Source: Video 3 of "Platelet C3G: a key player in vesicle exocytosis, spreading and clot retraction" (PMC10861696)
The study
The authors ask what C3G, an activator of the small GTPase Rap1, does in granule secretion. They use mouse platelets with more or less C3G, and PC12 cell clones expressing GFP alone (control), wild-type C3G or the hyperactive mutant C3G-Y554H, or with C3G silenced.

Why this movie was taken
It belongs to the live imaging of dense-core vesicles in PC12 cells. The cells carry neuropeptide Y fused to tdOrange2 (shown red), a vesicle cargo marker. They were filmed by TIRF microscopy, which lights only a thin layer next to the coverslip, at 37 °C with 56 mM KCl as the stimulus. The methods give one image every 0.3 s for 30 s; this file has 31 frames, so its exact timing is uncertain. Single panel, no printed clock, label or scale bar. The clone is not labelled: from file order it is probably the GFP control, but wild-type C3G or C3G-Y554H is possible.

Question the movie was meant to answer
How does the fluorescence of individual labelled vesicles near the cell surface behave over time under KCl stimulation in this clone?

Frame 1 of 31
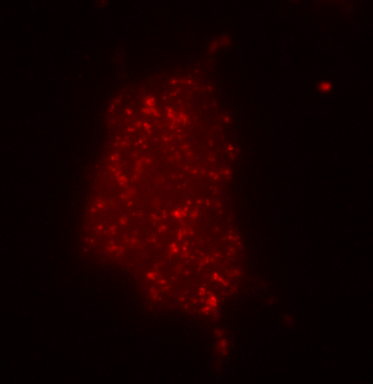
This PC12 cell, a chromaffin-derived neuroendocrine line, holds a reserve of dense-core vesicles just inside the membrane that rests on the coverslip, each loaded with neuropeptide Y-tdOrange2 in its lumen. In such cells, vesicles reach the cortex along the cytoskeleton, become tethered in the actin meshwork, dock and are primed by SNARE proteins. Raising KCl to 56 mM depolarises the membrane and opens voltage-gated calcium channels, and calcium acting through synaptotagmin triggers fusion. C3G, by activating Rap1, could influence delivery, docking or how the fusion pore opens, which is what the clones are meant to separate.

At the start the cell is well stocked: many discrete puncta cover its footprint, most probably single vesicles or small groups. Brighter clumps probably hold several vesicles too close to resolve, while dimmer, softer spots may lie deeper in the evanescent field or carry less cargo. Vesicles also occupy the thin extensions at both ends of the cell, where neurite-like processes probably begin. The diffuse glow between puncta probably comes from cargo or vesicles deeper in the cell. One frame cannot show which vesicles are docked, or whether KCl has already acted; cargo release would appear as a brief flash and spreading cloud or a sudden loss, whereas slow dimming could be bleaching or retreat.

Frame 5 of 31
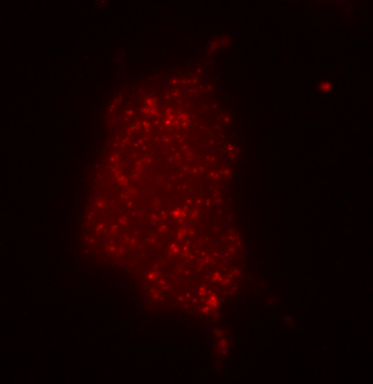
Most of the vesicle store stays tethered over these frames: the central cluster and the short row of vesicles beside it keep their places. This fits a pool held at the cortex by actin or docking contacts, though immobility alone does not prove docking.

One site breaks the pattern. At the lower edge of the large upper vesicle group, where no comparable punctum was visible, a compact one appears between frames 3 and 4 and is still bright in frame 5. A vesicle has probably arrived at the membrane or moved into stronger evanescent light. A fusion pore that neutralises the acidic lumen would also brighten Orange2-type tags, but in insulin-secreting cells neutralisation raised NPY-td-mOrange2 signal only about 1.5-fold (PMC4474633); this peak rises about threefold above its surroundings, so a pore alone is unlikely to explain it. No spreading cloud accompanies it and it has not vanished, so full cargo release is not shown; arrival combined with a narrow pore that retains the peptide remains possible.

Near the upper margin, a small vesicle also becomes clearer and its neighbours shift slightly, suggesting short-range cortical movement. The slight general dimming is more likely bleaching than release.

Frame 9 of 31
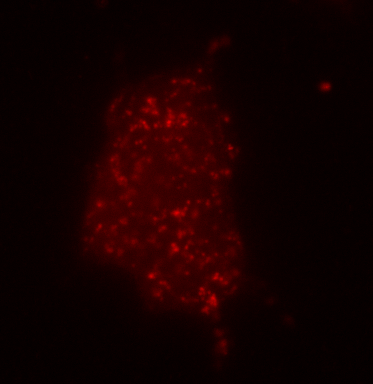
The bright vesicle at the lower edge of the upper group is held at the membrane rather than released. It stays a compact punctum through frame 9 and is still the brightest in the group; allowing for the cell's overall dimming, it has lost little since frame 5. It shifts by about a vesicle's width toward neighbours above it and begins to merge with them into a short column. No cloud surrounds it, so most of its cargo has probably stayed inside. A vesicle newly lodged at the membrane would behave this way; a pore that opened and kept its peptide could too, and NPY-tdOrange2 intensity alone cannot separate them.

Elsewhere, the cell reshuffles part of its cortical store. In the short row toward the side margin, above the central cluster, one vesicle fades and its neighbour shifts, while vesicles along the lower margin regroup and a small one near the upper process becomes clearer. These changes suggest tethered vesicles jostling in the cortical actin and moving in and out of the evanescent field, though silent loss by fusion is possible. The central cluster holds its place, so any release so far is sparse, not a synchronous burst.

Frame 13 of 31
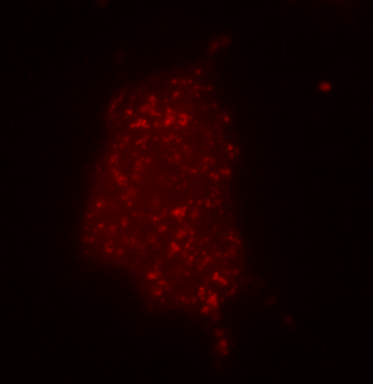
The cell keeps rearranging its cortical vesicle store without a recognisable release: no punctum flashes into a spreading cloud between frames 9 and 13. The clearest change is in the large upper group. On its side nearer the central axis, vesicles settle into a hook-shaped arrangement from frame 10 onward, while those on the opposite side draw together into a short, compact row by frames 12 and 13. These stepwise shifts of about a vesicle's width probably reflect loosely tethered vesicles moving within gaps in the cortical actin, perhaps nudged by myosin or calcium-driven actin remodelling, neither of which is labelled.

The vesicle at the top of this group loses more than a third of its signal by frames 12 and 13. The cell as a whole dims by only about 6% over the same frames, so bleaching cannot account for it. A small retreat from the membrane is likely, although slow leakage through a narrow pore remains possible. The vesicle that arrived by frame 4 is still bright at frame 10, steps down modestly at frame 11 and remains the brightest punctum in the group, now within a short column. This slow decline, with no cloud, suggests that most of its cargo is still retained. The central cluster and the vesicles in both processes hold their positions, so the surface store remains largely intact.

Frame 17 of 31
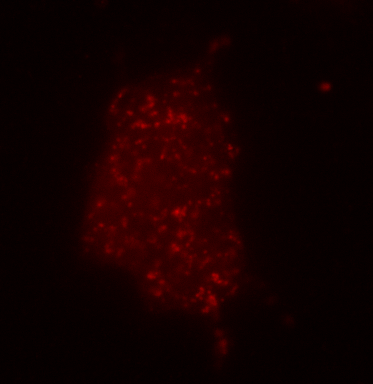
The cell now brings cargo into view at a sparsely stocked site while its established store loosens locally. Below the large upper group, near the cell's midline, a faint punctum emerges around frame 16 and becomes a brighter, slightly elongated spot by frame 17. A vesicle has probably moved toward the membrane into stronger evanescent light, and its elongation may reflect movement during the exposure or a close neighbour. Pore opening with lumen neutralisation could also brighten it, but no cloud surrounds it, so release is not shown.

In the upper group, the hook-shaped arrangement opens into separate puncta by frame 17, and a vesicle stands out more clearly beside the compact row. A vesicle along the adjacent upper margin also brightens over frames 15 to 17. The earlier groupings were therefore transient, which supports loose tethering rather than fixed clusters. The central cluster largely persists, suggesting that mobility differs between sites, with most cargo still retained.

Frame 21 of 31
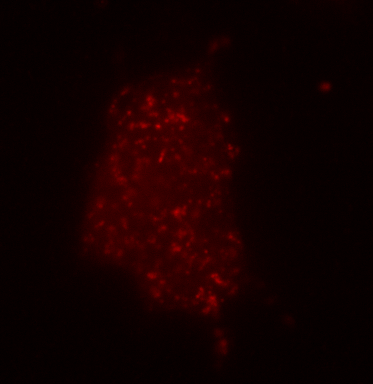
The cell holds the newly arrived cargo at the membrane near its midline instead of releasing it. The spot that emerged below the upper group stays in place, strengthens through frames 18 to 20 and resolves into a short, slanted rod still present in frame 21. Because this shape persists over several frames, movement during one exposure no longer explains it well. More likely it is an elongated, tubule-like carrier, or two vesicles in line along a cytoskeletal track, coming closer to the membrane; the track is a guess, since no filament is labelled.

The vesicle that has been brightening along the upper margin behaves differently. It strengthens until frame 19, then in one interval its bright core is lost; by frame 20 a dimmer, softer, elongated spot lies slightly farther along the margin, and its site has lost about 40% of its signal. A slow rise followed by a sudden drop could be partial release, but no cloud is seen and a quick step along the margin or retreat would look similar.

Next to the compact row in the upper group, a single vesicle brightens by frames 19 and 20 and eases slightly by frame 21, remaining a tight punctum, most simply by approaching the membrane. Toward the side margin, a faint strand joins two puncta in frames 20 and 21, possibly cargo moving between them. The central cluster stays put, so most neuropeptide is still retained.

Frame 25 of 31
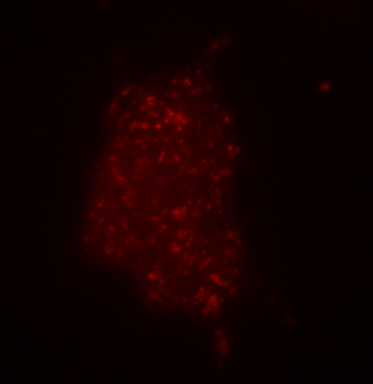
The cell keeps exchanging vesicles at its cortex, with one carrier fading as another comes into view beside it. The slanted rod near the midline stays in place with its shape intact but dims by frames 24 and 25, by more than the cell's overall bleaching over these frames, which suits a slight retreat better than full fusion. Its persistence strengthens the case for an elongated carrier or two aligned vesicles. Next to it, a vesicle that was faint at frame 21 brightens by frames 23 and 24 and stays, probably by moving toward the membrane, though lumen neutralisation through a pore is possible.

Toward the side margin, the inner of the two strand-linked puncta weakens stepwise and by frame 25 has lost its compact core, while a faint strand still runs from its place toward the outer punctum. Its cargo has probably spread into an elongated compartment or moved along the cortex, or the vesicle has sunk deeper; slow leakage cannot be excluded. The axis-side vesicles of the upper group separate into sharper puncta, one of them clearly brighter by frame 25, and others gather and brighten at the upper margin. No spreading cloud appears, and the central cluster remains anchored.

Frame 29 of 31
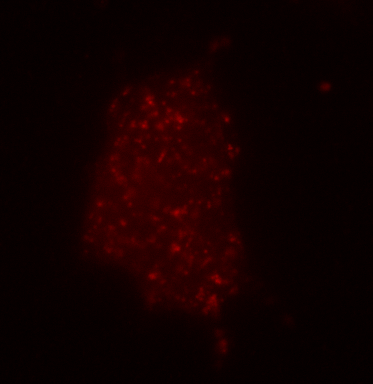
The vesicle that had just come into view beside the slanted rod does not become stably held. It weakens and loses its compact shape from frame 26, and by frame 29 it is barely distinguishable, so its stay in the evanescent field was brief. A short visit to the membrane followed by retreat fits this gradual loss, although slow cargo leakage is possible. The rod itself persists and is clear again through frame 28, so its earlier dimming was not irreversible cargo loss or simple bleaching; small changes in depth are more likely.

Next to the compact row in the upper group, the single bright vesicle broadens into a softer patch that remains at frame 29. Its peak halves over frames 26 and 27, yet its summed signal falls by only about 15%, so most of the cargo is still there. Freely released peptide would normally disperse faster, so retreat, lateral movement or an unresolved neighbour is more likely, but partial release with cargo lingering locally cannot be excluded.

Two puncta sharpen late in the interval: one at the top of the upper group over frames 28 and 29, and one near the upper margin that roughly doubles in brightness at frame 29, where a faint pair had been. Both could be vesicles stepping toward the membrane or merging in the image; a pore opening would look similar at first. The central cluster remains anchored, and most of the labelled store is still at the cortex.

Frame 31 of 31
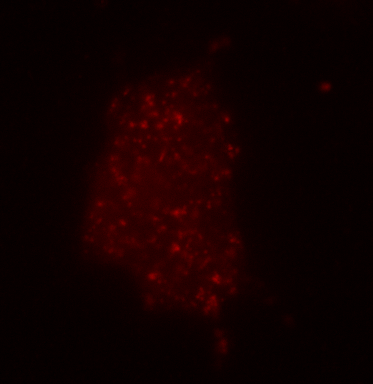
The cell ends the recording still exchanging vesicles locally at the cortex, with most of its labelled neuropeptide retained. At the top of the upper group, the punctum that sharpened by frame 29 drops back by frame 30 to about its earlier brightness, still punctate and without a spreading cloud, so a brief approach and withdrawal is likely, though a short pore opening or rapid partial release between images is possible. The upper-margin spot also softens, and an axis-side vesicle that has been fading is almost gone by frame 31, again without a cloud; retreat fits its gradual loss, but slow leakage cannot be excluded. The remaining axis-side vesicles draw back into a compact hook by frame 31, again suggesting loose tethering. Beside the slanted rod, which persists but looks fainter, a soft spot sharpens by frame 31. If this is the vesicle that faded earlier, its loss was a reversible retreat rather than release, but a new arrival is equally possible.

Across the movie, the central cluster stays anchored while other vesicles brighten, fade and shift individually. No synchronous burst or unmistakable full fusion is visible. Brief flashes could fall between images, so this does not show that KCl failed to trigger secretion, nor does it isolate an effect of C3G.

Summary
PC12 cells package neuropeptide Y into dense-core vesicles and hold them at the cortex. In such cells, depolarisation admits calcium, which triggers SNARE-mediated fusion of primed vesicles. Events are given by frame, because the interval is unknown: 31 images could span about 9 s at the stated 0.3 s, or 30 s at one per second.

This cell starts with a well-stocked surface store and keeps most of it. The central cluster and the vesicles in the lower process largely hold their places throughout. Other vesicles behave individually. One appears abruptly in the upper group at frame 4, stays bright through frame 10 and then declines slowly, without a cloud. The upper group regroups from frame 10 and loosens by frame 17. Near the midline, an elongated carrier appears around frames 16 to 17 and persists to the end, while a neighbour brightens at frames 23 to 24 and fades by frame 29. At the upper margin, a vesicle brightens over frames 13 to 19 and abruptly loses its bright core at frame 20, the most release-like change seen. Vesicles are probably jostling in cortical actin and changing depth, while the cell dims overall by about a third, probably mostly by bleaching.

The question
The movie answers this partly. Individual vesicle fluorescence is heterogeneous: many vesicles stay nearly steady apart from the shared dimming (central cluster, frames 1 to 31), one brightens suddenly and declines slowly (frames 4 to 18), one rises gradually and drops within one interval (frames 13 to 20), and others appear, fade or shift (frames 16 to 31). No synchronous burst or unmistakable full release is visible. Narrow-pore opening, depth changes and slow leakage remain unresolved, because the tag responds to both pH and evanescent depth. Neutralisation raised NPY-td-mOrange2 signal only about 1.5-fold in insulin-secreting cells (PMC4474633), so the largest rises here need arrival or approach as well. Brief flashes could fall between images. With no marked KCl onset, unstimulated baseline or identified clone, the movie cannot establish a response to KCl or an effect of C3G. In the study's next movie, also of unlabelled clone, arrows mark puncta that newly brighten and persist, much like the frame 4 vesicle.

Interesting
First, the midline rod keeps its slanted shape from about frame 18 to 31. It could be a tubular carrier, such as an endosome or immature vesicle, or two vesicles held in line. I am confident that it persists, but unsure of its identity. Super-resolution or correlative electron microscopy with endosomal and microtubule markers would help.

Second, anchored and mobile vesicles coexist: the central cluster's vesicle pattern is still recognisable at the end, whereas the axis side of the upper group has almost completely rearranged. This could reflect local differences in cortical actin or docking. I am confident of the contrast, but not of its cause. Single-vesicle tracking with LifeAct, before and after latrunculin and in Rap1-inhibited cells, would test it.

Third, the vesicle that appears at frame 4 remains the brightest punctum in its group to about frame 16, whereas the upper-margin vesicle loses its core in one interval. The first probably arrived and stayed, with or without a cargo-retaining pore; the second could have released cargo, stepped sideways or retreated. I am confident of the different time courses, but have low confidence in any mechanism. Faster TIRF with a membrane-bound pH-sensitive reporter, a pH-insensitive vesicle marker and ammonium pulses could separate them.

